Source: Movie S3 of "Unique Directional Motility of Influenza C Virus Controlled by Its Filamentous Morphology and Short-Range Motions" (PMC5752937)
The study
The authors place purified, unlabeled influenza C virus particles on glass coated with bovine mucin, a sialoglycoprotein that acts as the viral receptor and is fixed to the surface. They track single particles of a mostly filamentous strain, Ann Arbor/1/50 (AA), and a mostly spherical strain, Taylor/1233/47, to study how the particles behave on the receptor surface. No cells are present.

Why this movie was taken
It is one of several example recordings of a filamentous AA virus, with no antibody treatment described, at room temperature (25 to 27°C). It is a single grayscale panel from surface reflection interference contrast microscopy (SRICM, 100× objective). There is no fluorescent marker; contrast comes from light reflected where a particle lies against the glass, and a filamentous virus appears as a dark rodlike object. Images were acquired every 1 s; the movie plays at 100× speed. No clock is printed. Scale bar (black, lower left) 1 µm. The movie number is inferred from the file name and order.

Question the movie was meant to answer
What, if anything, happens to the position, orientation and shape of a single filamentous virus on the receptor-coated surface over time?

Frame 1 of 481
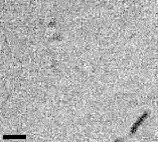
A single influenza C virion of the filamentous AA strain lies bound along its length to a carpet of immobilized mucin, seen as a straight dark rod a little over 1 µm long. The rod is dark along its whole length, so most of the filament is probably held close to the glass, tethered by many weak bonds rather than by one end. Those bonds come from HEF, the main surface spike, known from other work to form trimers packed in a regular lattice over the envelope. HEF binds 9-O-acetylated sialic acid, and its esterase domain removes that acetyl group, destroying the receptor; it also carries the fusion function, which should stay idle here without low pH or a target membrane. The particle has no motor protein and no ATP-driven machinery.

The experiment therefore asks whether binding and cleavage by the same spike simply hold the virus, release it, or let it shift onto uncleaved receptors while still attached. The filament's axis also lets turning be told apart from displacement. One frame cannot show motion, so this is the starting position and orientation. Another particle may be entering at the nearby field edge, and the faint distant patches could be small or loosely attached particles, or background.

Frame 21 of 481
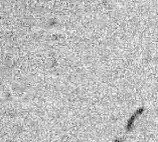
The virion is moving sideways while still bound, and it bends as it goes. By about 8 s its middle has bowed out to one flank while both tips have hardly moved. The tips then follow, and by 20 s the whole filament has shifted roughly 0.2–0.3 µm, almost perpendicular to its long axis. The distant spots stay in place, which argues against stage drift.

The bow implies that the HEF contacts are not released together: the middle probably gained ground while bonds near the tips still held, and the tips caught up as those bonds broke or were cleaved. The rod remains dark along its length, so it was probably never far from the mucin. The envelope and underlying matrix layer must be flexible enough to bend.

Sideways motion suits a filament whose whole flank touches receptor, with thermal motion supplying the steps and cleavage possibly disfavouring return. One short shift cannot yet separate that bias from random diffusion or weak flow.

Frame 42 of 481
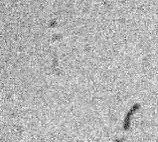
The virion takes a second step toward the same flank, again in parts rather than as one rigid rod. The middle bows forward first, sharpening the bend by about frame 25 while both tips stay nearly in place. The upper tip then swings in by roughly 0.2 µm by about frame 36, while the lower tip hardly advances, so the filament's axis turns by more than 10°. Progress slows to about 5 nm/s near frames 33-37, and by 42 the lower tip has begun to follow by about 0.1 µm, still leaving the body curved.

This sequence fits patches of HEF bonds letting go at different times, with the lagging lower end probably holding more intact receptor contacts for longer. The middle dims to roughly half its usual contrast at 36-41 while both ends stay dark. That stretch may have lifted slightly from the mucin, with the ends keeping the virion attached.

Repeating the same direction is what cleavage behind the virion would favour, since the receptors left there would bind less well, but two steps could still be chance. The distant spots have not shifted noticeably, again arguing against stage drift.

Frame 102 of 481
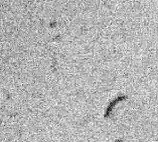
The virion now travels persistently, gliding broadside with the bowed middle of its flank leading and both tips trailing. Its centre advances most of a body length in 60 s (roughly 15 nm/s), in uneven increments but with no retreat. This weakens plain random diffusion, which should often double back. It favours a burnt-bridge scheme: HEF esterase probably strips acetyl groups beneath the filament, so thermal steps are caught more often by intact receptors ahead.

The lower tip, which lagged before, now covers more ground than the upper one (about 1.0 against 0.75 µm), so the axis turns back by about 15°. That corrects my earlier guess of a stronger hold at the lower end as anything lasting; grip along the filament probably shifts as receptors are bound and cleaved. The tips may trail because their bonds release last.

The distant spots and the particle at the nearby edge shift by only a few hundredths of a micrometre, so drift cannot carry the virion this far. Flow is less likely too, although those particles could simply be stuck.

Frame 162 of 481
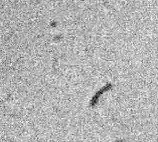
The virion keeps gliding broadside in the same direction, advancing about 0.8 µm in 60 s (roughly 13 nm/s) with no reversal. It holds nearly still at 102-107 and slows to about 6 nm/s around 139-145. Influenza C filaments are about 80-120 nm wide (PMC4707155), so the virion leaves its own contact strip every 6-9 s. HEF must therefore bind, release and probably cleave on that timescale to keep a depleted strip behind it.

The tips still move out of step: the upper one gains about twice as much as the lower by frame 112. The body nearly straightens by 122, bows forward again by 132, then flattens, so the bend is not fixed; it probably reflects changing tension as the middle advances and the tips release.

The middle fades twice while both ends stay largely dark, briefly at 128-131 and then for about 7 s at 139-145, to around a third of its usual contrast. A nearby fixed spot keeps its contrast, so focus is not the cause. The middle probably arched slightly off the mucin between two attached ends. Progress is slow during the longer episode, as if the ends were holding, and the middle is dark again by 146.

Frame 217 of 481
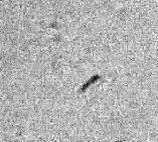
The virion keeps gliding broadside toward the same flank, its centre advancing another 0.6-0.7 µm in 55 s. The average of about 12 nm/s hides a clear stop and start: a fairly even glide to about 195, during which the lower half pulls ahead and turns the axis by about 10°, almost no net gain from 197 to 208, then about 0.2 µm in the next 9 s. A pause and catch-up suit many HEF bonds that must release before the body slips onto fresh receptors. The filament is bowed at 199 and straight by about 205.

Its middle fades while the ends stay dark, briefly at 175-177 and repeatedly between 201 and 209, inside the pause. The middle may have arched off the mucin with the ends still anchored, and advance resumed as it darkened again.

Between 216 and 217 the rod suddenly looks about 20% shorter at its upper end. The remaining body, especially near that end, becomes darker, and a brighter patch flashes beside the tip. That end may have lifted, or folded back against the body; one frame cannot settle it.

A distant compact object turns dark abruptly at 197 and is gone by 205; it may be a particle that touched down briefly. Without a long multivalent contact, it would escape more easily.

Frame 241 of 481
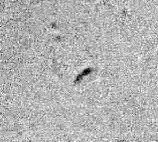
The virion keeps gliding broadside in the same direction in its shortened form, its centre advancing nearly 0.5 µm in 24 s (about 19 nm/s), faster than the earlier 12-13 nm/s, with no reversal. The two halves take turns. The lower half gains ground first, to about frame 229, tilting the axis by a few degrees; the upper half then catches up, undoing that tilt, and by 241 the filament is slightly bowed toward its leading flank again. This supports grip shifting along the flank as local patches of HEF bonds release and rebind, probably onto uncleaved receptors ahead.

The shortening persists. The rod settles at about 0.85 µm, some 30% shorter than before, and its upper third changes from one of the lighter parts to the darkest. The summed darkness of the whole rod falls by only about 5%. A tip that had merely lifted, or broken off, should have taken its darkness away; this pattern suits an end folded back over or beside the body better, perhaps with the body also held closer to the mucin. Interference contrast is not a measure of mass, so the fold stays a guess.

The distant compact object reappears dark at 221-236 about 0.2 to 0.3 µm from its earlier place, then fades abruptly. It is probably a particle that repeatedly approaches and leaves the surface.

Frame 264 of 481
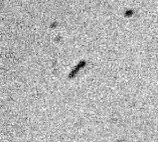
The virion keeps gliding broadside in the same direction, its centre advancing roughly 0.4 µm in 23 s (about 16 nm/s), a little slower than just before. The body stays gently bowed toward its leading flank until about 249, then flattens, and by 264 it is nearly straight with its axis turned by about 5-7°. The ends never fall far behind one another. The upper half gains slightly more by 245, the lower half from 245 to 249, and the upper tip swings up again between 260 and 264.

These alternating gains of well under 0.1 µm suggest that the last HEF bonds to let go change from end to end, so bending in the short filament is mild and little tension is likely to be stored. The movie cannot tell whether a bond broke or its receptor was cleaved. The rod is no longer than at 241 and its upper third is still the darkest, so whatever shortened that end has not reversed.

The distant compact object darkens again at 261-264, within about 0.3 µm of its earlier site, supporting a loosely held particle. The fainter distant spots stay put over this interval, which still argues against drift.

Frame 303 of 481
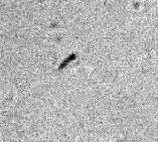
The virion glides another 0.5-0.6 µm broadside in 39 s (about 15 nm/s) with no reversal. From about 271 its lower part curves back, giving a mild forward bow. The two ends keep nearly the same pace until about 290. The lower end then gains more, about 0.17 µm by 297 against 0.09 µm for the upper, so the body straightens and the axis turns by nearly 10° before partly recovering. HEF contacts at the upper end probably held a little longer here. Since either half can pull ahead, the final bonds to let go are probably not tied to one specialised tip, but depend on where intact receptors still hold. The lost length has not returned, and the upper third remains the darkest.

The distant compact object is dark again from 277 and moves away to about 0.6 µm from its 264 site by 297, then fades. I should correct my loosely held reading: it is probably a weakly bound, mobile particle. It travels sideways opposite to the virion, which argues against a shared flow carrying both.

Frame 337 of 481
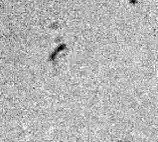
The virion keeps gliding broadside toward the same flank, now more smoothly. Its centre advances about 0.6 µm in 34 s (roughly 17 nm/s), at a similar pace in both halves, with no reversal in the sampled frames. To 320 it moves as a nearly straight rod, both tips keeping up, so HEF bonds are probably turning over evenly along the flank. From 326 it bends again. The upper tip stalls until 331 while the lower end creeps on, then swings forward by 337, leaving the filament bowed in the travel direction with little net turn. This fits a brief local hold by upper-end contacts, released by breakage or receptor cleavage.

The fainter stationary spots stay put, and the upper end now lies close to one of them, though no contact is clear. The distant compact object darkens again at the field edge by 320, then shifts sideways the same way as the virion, so its earlier opposite motion is weaker evidence against flow than I suggested; its changing direction still suggests independent wandering.

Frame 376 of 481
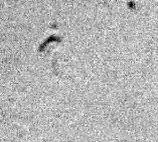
The virion keeps gliding broadside in the same direction, its centre advancing about 0.6 µm in 39 s (roughly 15 nm/s), and now passes over one of the distant fixed spots. To 346 it moves as a nearly straight rod, then slows to about 10 nm/s until 357. From 363 the middle and lower half advance slightly faster than the upper end, and the body bows forward again by 376.

The upper end seems to grow a sharp hook and the filament seems to lengthen by about a quarter at 376. The hook ends exactly where the fixed spot lies. Allowing for the spot's own darkness, the upper end is only gently curved and still advancing, and the length has hardly changed. The spot, perhaps a stuck particle, therefore overlaps the filament and gives no clear sign of pinning it; a weak drag on the upper tip remains possible. The filament crosses it without stopping, as expected if HEF contacts turn over locally along the whole flank.

The distant compact object fades and darkens again with only a small shift, not following the virion.

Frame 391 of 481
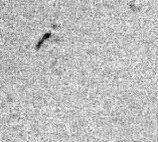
The virion parts from the fixed spot at its upper end and keeps gliding toward the same flank, its centre gaining roughly 0.2 µm in 15 s. The spot still overlaps the upper end at 379. From 381 a pale gap opens between filament and spot, and by 386-391 the virion is a separate, nearly straight rod while a faint spot remains where the hook had ended.

This supports a separate object lying under or beside the tip, not a lifted end returning. The rod is as short as before the encounter, and the spot was there before the virion arrived, so a shed fragment is unlikely.

The upper end gains slightly more than the lower as it leaves, turning the axis by nearly 10° and flattening the bow. HEF contacts near the spot may have held it back a little before breaking or being cleaved. There is no abrupt recoil, so little bending tension was probably stored, and the glide continues without visible detachment.

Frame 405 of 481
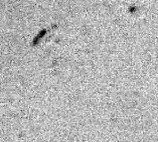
The virion glides on broadside in the same direction after leaving the fixed spot, its centre gaining a little over 0.2 µm in 14 s, again unevenly. Both tips hold nearly still until about 395. The whole filament then advances through 396-405, with both tips moving, and ends straighter with only about 5° of turn. HEF bonds along the flank probably held during the pause, then turned over more evenly, so neither end acted as a lasting anchor.

The filament fades for about 3 s around 396, most visibly in its middle and upper half, with a faint arc beside it. The fixed spot nearby does not fade, so a focus change is unlikely; the virion may have lifted slightly from the mucin just as the pause ended. Its full darkness by 398 shows no lasting loss of contact.

The spot at the former hook remains after the virion leaves, supporting a separate object rather than a lifted tip. The upper end passes a second fixed spot without visible snagging. The distant compact object fades and then darkens near its previous site, still consistent with intermittent, weak contact.

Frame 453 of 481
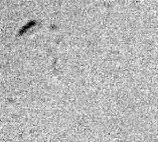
The virion keeps gliding broadside toward the same flank, its centre gaining roughly 0.7 µm in 48 s (about 14 nm/s), with no reversal. The halves share the advance unequally. Both ends move until 421. The upper tip then nearly stalls to about 435 while the lower half swings forward, tilting the axis by more than 15°. The upper tip catches up by 445, partly undoing the tilt, and by 453 the lower end leads again, leaving the filament slightly bowed forward and turned by 10-15° overall.

Nothing visible touches the upper tip during this stall, so it does not need a snag. HEF bonds to intact receptors probably held that end until they broke or were cleaved.

More than seven minutes of one-way travel without visible detachment makes unbiased diffusion a poor explanation, though receptor depletion is inferred, not seen. The fixed spots remain behind. The distant compact object disappears by 413 and does not darken strongly again, so its weak surface contact was probably lost.

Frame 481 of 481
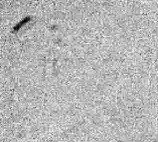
The virion is still gliding broadside when the recording ends, its centre gaining another 0.3 µm in 28 s (about 10 nm/s, one of its slower stretches) with no reversal. The lower half gains more ground until about 467-472, tilting the axis by several degrees. The upper half then swings forward by 476, so the filament finishes nearly straight with little net turn. HEF bonds near the upper end probably held longest before breaking or having their receptors cleaved.

Added up, the intervals give nearly 7 µm of travel in eight minutes. The distant spots crept together by less than 0.2 µm, the opposite way, so slow drift slightly hides the travel and does not create it. The particle stays attached and bends only transiently; it ends about 0.35 µm shorter than just before its sudden shortening. Short, local holds set its rhythm while direction persists. HEF binding and esterase cleavage together best explain this as motor-free, receptor-biased motion, but proof would need esterase inhibition, and flow needs its own control. In the airway, such gliding could help virus cross mucus without becoming stuck on decoy receptors.

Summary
A motorless virion probably moves because HEF both binds 9-O-acetylated sialic acid and destroys it. Many weak bonds along the flank let go at different times, thermal motion supplies the steps, and receptor loss behind the particle disfavours return, as already proposed for influenza C (PMC6516830). The movie shows the motion; cleavage is inferred. The filament glides broadside from the start, about 6.8 µm net in 480 s (14 nm/s), straying no more than about 0.2 µm from a straight line. It never moves back over any 20 s; its longest pause is at 197-208 s. Its middle bows ahead, and either end can lag. Before 217 s the middle also fades for 3-9 s at a time (139-145, 201-209 s) while the ends stay dark, probably arching off the mucin. At 217 s the rod shortens abruptly and stays short. Around 363-383 s it crosses a fixed spot whose overlap mimics a hooked, lengthened end. Four distant spots drift together by less than 0.2 µm against the travel, so drift does not explain it.

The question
The movie answers the descriptive question clearly for this one virus. Its position changes persistently in one direction. Its long axis stays roughly perpendicular to travel, rocking by up to about 20° and ending 10-15° from the start. Its shape alternates between nearly straight (122, 264, 481) and bowed (102, 199, 376), so bending is reversible. Its length is not constant: it grows slowly from about 1.1 to 1.25 µm, then drops to about 0.85 µm in a few seconds.

Why it moves needs the companion recordings. With antibody to the esterase, particles stay bound and the one filament measured slows about twentyfold; with antibody to the hemagglutinin function, about three quarters of the dark particles leave the surface. Both fit a need for binding and cleavage together. Other filaments in the study turn and change course, so straightness is not universal and a steady flow is an unlikely cause.

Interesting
1. The filament's axis predicts travel direction. A long flank could leave a wide depleted strip behind it, favouring broadside steps. Filaments in two companion recordings also move mostly across their axis. Influenza A filaments, with separate binding and cleaving spikes, instead move away from a neuraminidase-rich pole (PMC6516830). The alignment is certain here; the explanation is moderately likely. Test filaments at random orientations, with flow stopped or reversed, and receptors HEF cannot cleave.

2. The ends alternate as the lagging point, and the middle moves more slowly while it is faded (about 10 against 14-15 nm/s). Rupture or cleavage of the last local bonds may set the pace, with bending storing a little tension. The lag is clear; the role of tension is speculative. Faster imaging with tip tracking, across receptor densities and graded esterase inhibition, could test it.

3. At 217 s the rod lost about 30% of its length while its upper third became the darkest part and total darkness hardly changed. Afterwards the middle no longer faded clearly by itself and the mean speed rose slightly, from 13 to 15 nm/s. The end may have folded back on the body; simple lifting or loss fits less well, but contrast is not mass. Confidence in the event is high, in the fold low. Simultaneous membrane-dye fluorescence and SRICM would separate true length from contact length.

